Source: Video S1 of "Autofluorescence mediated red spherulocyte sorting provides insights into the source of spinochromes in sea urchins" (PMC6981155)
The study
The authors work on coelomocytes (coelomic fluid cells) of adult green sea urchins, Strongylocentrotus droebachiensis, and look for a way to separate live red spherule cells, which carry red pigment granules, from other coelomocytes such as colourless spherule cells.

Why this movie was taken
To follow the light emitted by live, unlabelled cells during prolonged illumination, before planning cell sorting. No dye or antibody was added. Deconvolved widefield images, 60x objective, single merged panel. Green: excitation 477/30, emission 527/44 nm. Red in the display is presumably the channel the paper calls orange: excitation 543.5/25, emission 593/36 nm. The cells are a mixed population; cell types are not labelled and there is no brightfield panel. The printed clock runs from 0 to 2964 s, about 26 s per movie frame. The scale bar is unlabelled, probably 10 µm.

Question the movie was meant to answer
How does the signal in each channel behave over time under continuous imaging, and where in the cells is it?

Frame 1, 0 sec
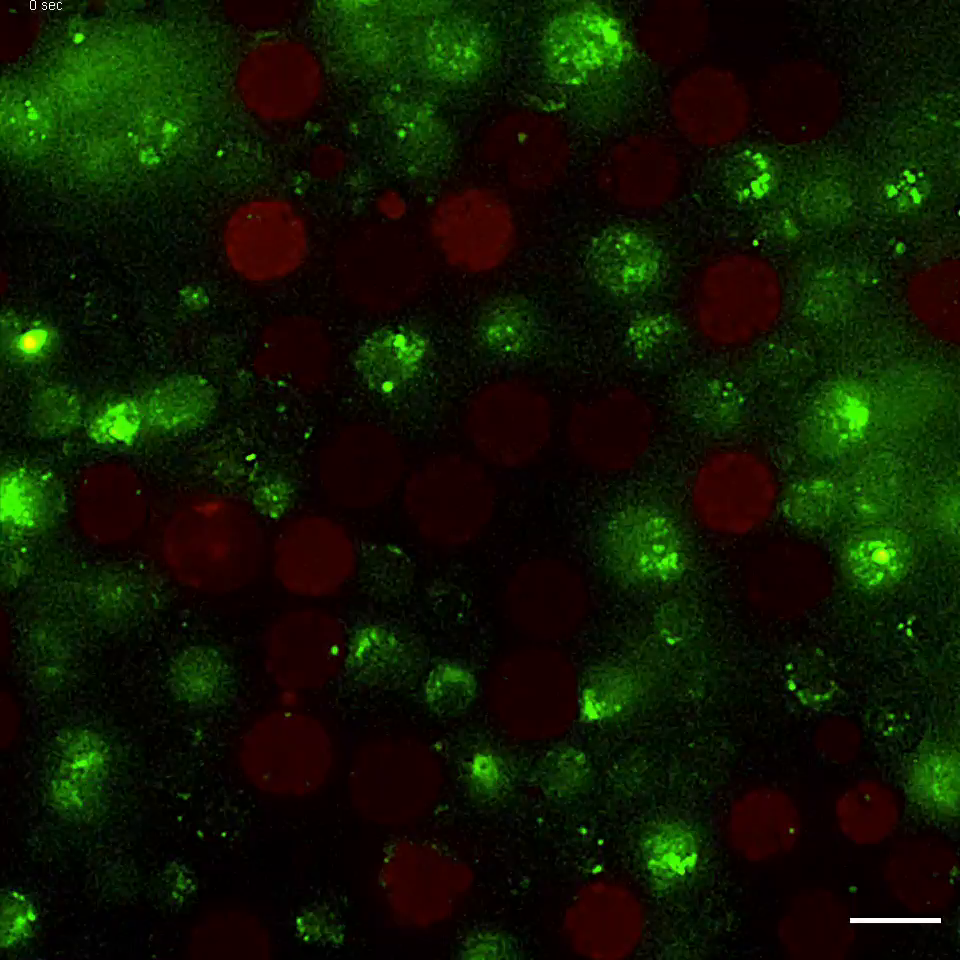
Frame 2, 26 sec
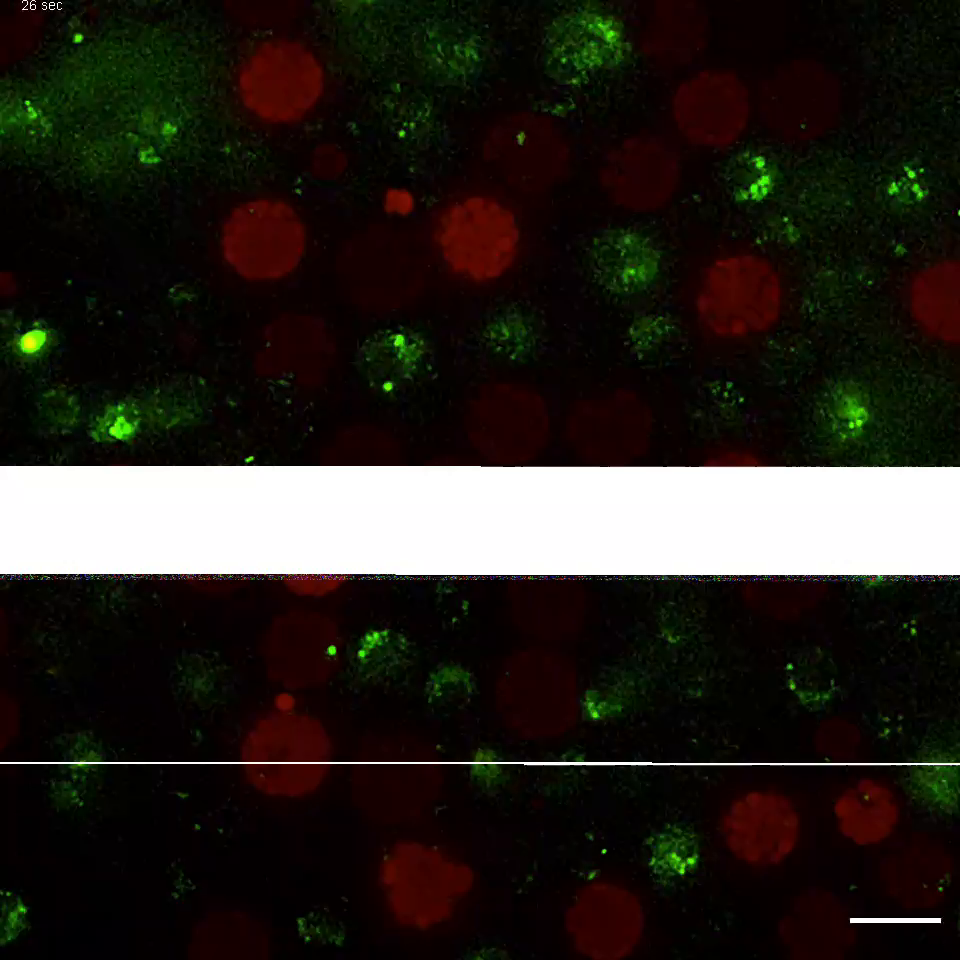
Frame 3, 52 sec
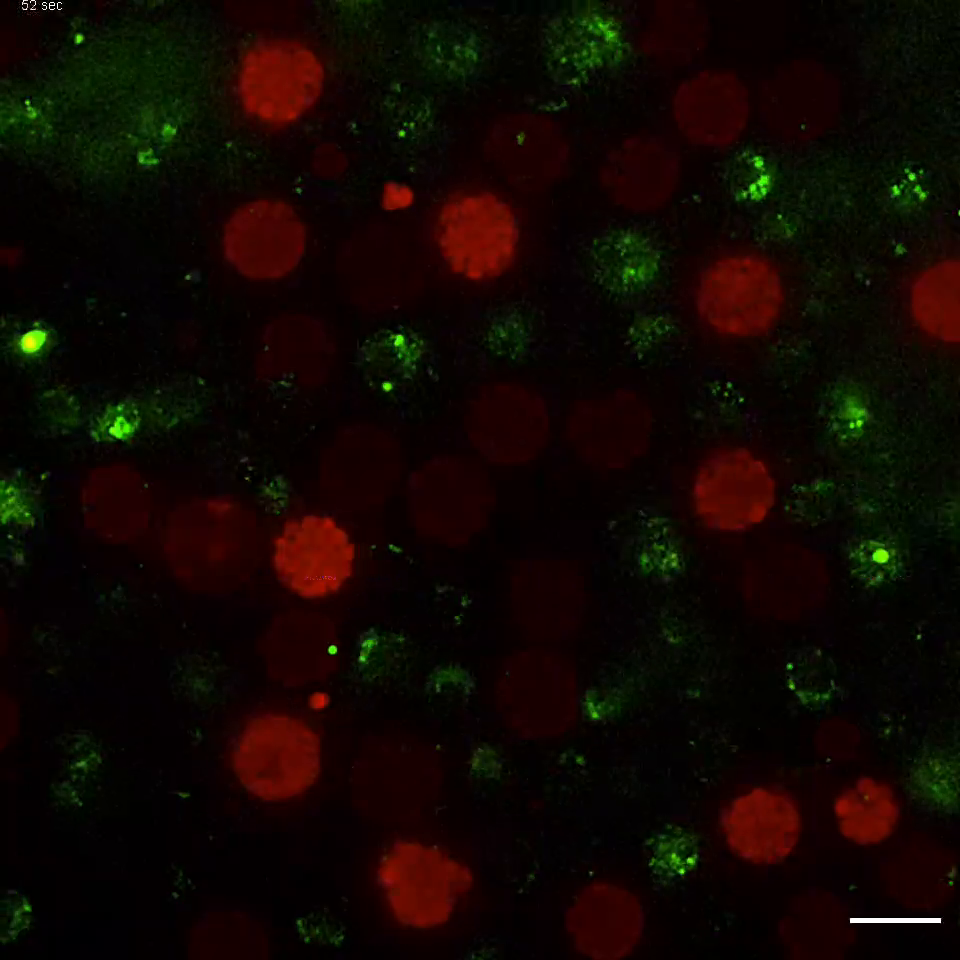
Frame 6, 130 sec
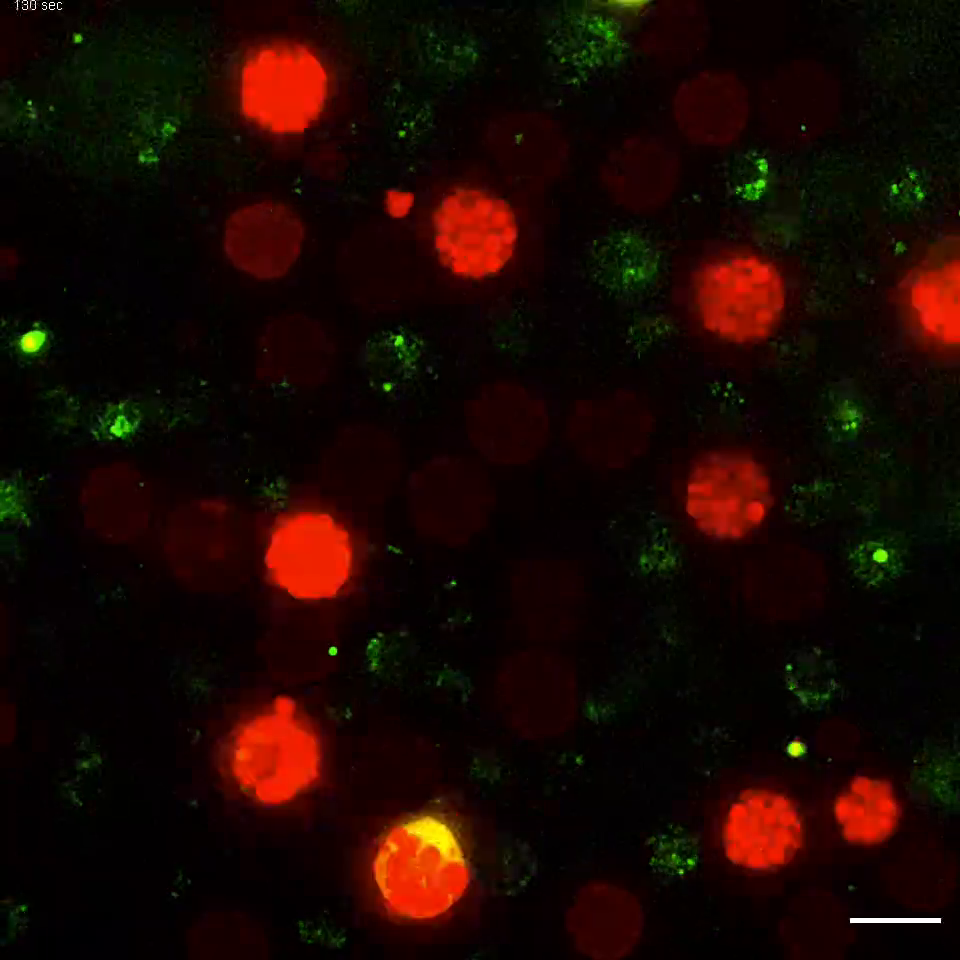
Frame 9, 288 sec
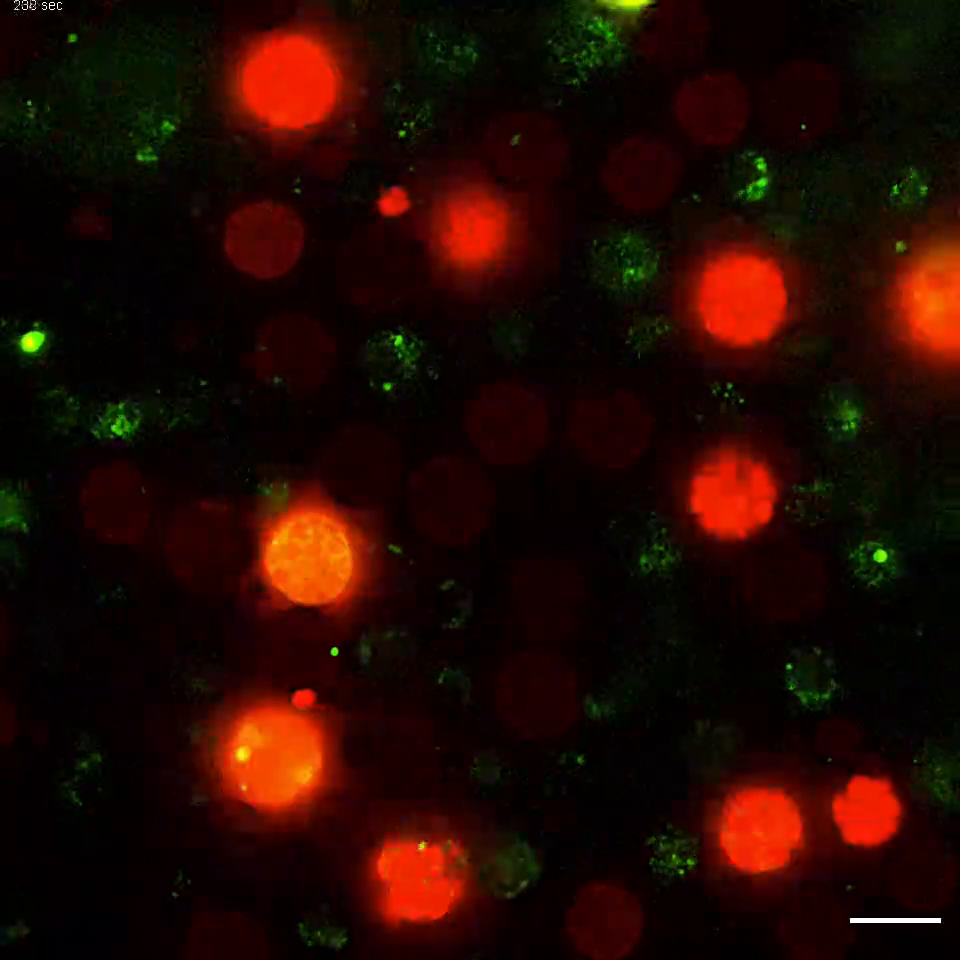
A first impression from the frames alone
Illumination switches on 593 nm emission in spherules instead of bleaching it, and the cells divide into responders and delayed cells. Under the same light the 527 nm haze and puncta fade, while about ten cells gain 40-65% at 593 nm in the first 26 s and saturate within minutes. Adjacent smooth cells stay flat. Photoconversion, oxidation of a naphthoquinone or relief of quenching would each give a rise. The sharp split between touching cells points to granule chemistry, maturity or cell subtype. The early gain may identify a cell state better than starting brightness does.

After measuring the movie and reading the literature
Light brightens urchin red cells in two waves
In one field of red sea urchin immune cells under continuous illumination, 10 of 34 measured bodies brightened within about a minute, 9 of those 10 visibly in their pigment granules, while most of the other 24 brightened strongly only after about ten minutes, and 18 of the 23 of these that were scored lit up around patches that stayed dark.

Sea urchin red spherule cells carry naphthoquinone pigment in granules. The first reader saw about ten cells gain orange emission under imaging light while neighbours stayed flat, and proposed two kinds of cell. What this movie cannot test is the cause: there is no dose series, dark interval or unsaturated raw data.

The description holds. Of 34 measured bodies, 10 rose 1.57-2.84 times by 52 s and 24 changed by 0.96-1.16 times. Eight of the ten could be read at 26 s and had gained 36-65%. Tripling came at 78-156 s in the ten and from 650 s in the rest. That gap is less clean than it sounds: at a 1.5-fold threshold it shrinks to 52-234 s, perhaps through glow, and one excluded small body tripled at 468 s.

The flat cells are not unpigmented. Fig. 1A is brightfield of this field, and the early and late cells I could match are equally black. They respond later, so they are delayed, not inert.

The addition is where the light appears. By eye, granules brightened in 9 of 10 early and 1 of 23 late cells; the surroundings brightened around dark patches in 0 of 10 early and 18 of 23 late cells; 5 were unclear. Against this, my scoring was weakly blind, the automatic skewness score overlapped between groups, and saturation hides later events in early cells.

S2 is cell 13 of this field and no independent repeat. S3 is separate: 1 of 3 cells rises early and 2 late. One late cell shows dark patches in a bright lumen as its spherules merge, then bursts; the other lights a bleb. The early S3 cell looks smooth while rising, so granule-first brightening is not repeated. It gains about sixfold before its core clears, which speaks against bulk self-shielding, though the core is near the black floor.

Leakage into the lumen and photoproducts or dequenching in granules are inferences. A threshold in one population remains a strong rival: starting brightness predicts the wave (AUC 0.91) and the pattern (0.975). Bright late cells, and the later onset of brighter early cells (rho 0.76), go against it. Neither position nor nearness to early cells predicts onset.

The paper reports the rise, its limit to the lit area and the clearing, with orange mainly in sacs; Fig. 1E shows only an early cell. The nearest analogue I opened elsewhere is the nematode gut granule flash. The brightening is known; the split, and less surely the two patterns, were not found in print.

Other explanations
1. One population with a threshold, brightest cells first. For: R0 predicts the early wave with AUC 0.91 and the pattern with AUC 0.975; the gap narrows at low thresholds. Against: bright cells 9 (R0 66), 39 and 16 (45) are late; within the late group R0 does not predict earlier onset (rho +0.32, p = 0.13), and within the 10 early cells brighter ones start later (rho +0.76, p = 0.012). Not excluded; 40%.

2. Relief of bulk pigment self-shielding. For: pigment finally clears. Against: in S3 the middle cell gains about sixfold while its core stays at 11-15 of about 115, and the top cell rises from 29 to 253 with its core median at 15-33 before the burst. The core is near the black floor and surface granules were not tested. 15%.

3. Bystander trigger by early lysis (about 390-620 s). For: order in time. Against: distance to the nearest early cell does not predict onset (rho -0.20, p = 0.36). A well-mixed signal is untested. 20% as a contributor.

4. Focus or uneven light. Against: field radius does not predict onset (rho 0.00) and the rise is several-fold. Cell height was not measured; 8%.

5. Codec, display or neighbour glow. Frame 2 is damaged; freezing of dim cells and glow were not tested and may exaggerate the sharpness of the split. The rise itself is also in S3. 3% for the rise, 15% for the sharpness.

6. Unpigmented cells as non-responders: against Fig. 1A.

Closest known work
PMC6981155 (source, opened) is nearest: same cells and movie; rise, clearing and limitation to the lit area. Left as new: the early and late split and, by eye, the two patterns.

PMC12610399 (opened in part): blue light makes nematode gut granules flash green, spread and fade; not all can be induced, and the authors suggest granule subgroups. Same: light-triggered rise, spread, loss, heterogeneity. Differs: nematode lysosome-related organelles, green rather than orange, no sharp red rise, no naphthoquinone setting, granules rather than whole-cell waves.

PMC9471872 (opened, passages only): urchin coelomocyte counts after challenge; no light response in those passages.

PMC7587531 (not opened, search listing): oxidation products of echinochrome A in solution; a possible chemical basis, no cells.

Searches in checks showed no report of two light-response classes of red spherule cells; they cover open titles and abstracts only.

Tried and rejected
Automatic segmentation merged touching cells, so ROIs were placed by hand. The skewness score failed to separate the two patterns, which counts against them; they rest on visual scoring. Nearness to early cells and field radius did not explain onset. S2 was rejected as a repeat because it is cell 13. S3 was rejected as a repeat of granule-first brightening, since its early cell looks smooth while it rises. The claim that early gain beats starting brightness is circular here: cells were grouped by early rise, so its AUC of 1.0 is built in, while R0 alone gives 0.91. Not tested: codec freezing, glow correction, cell height.

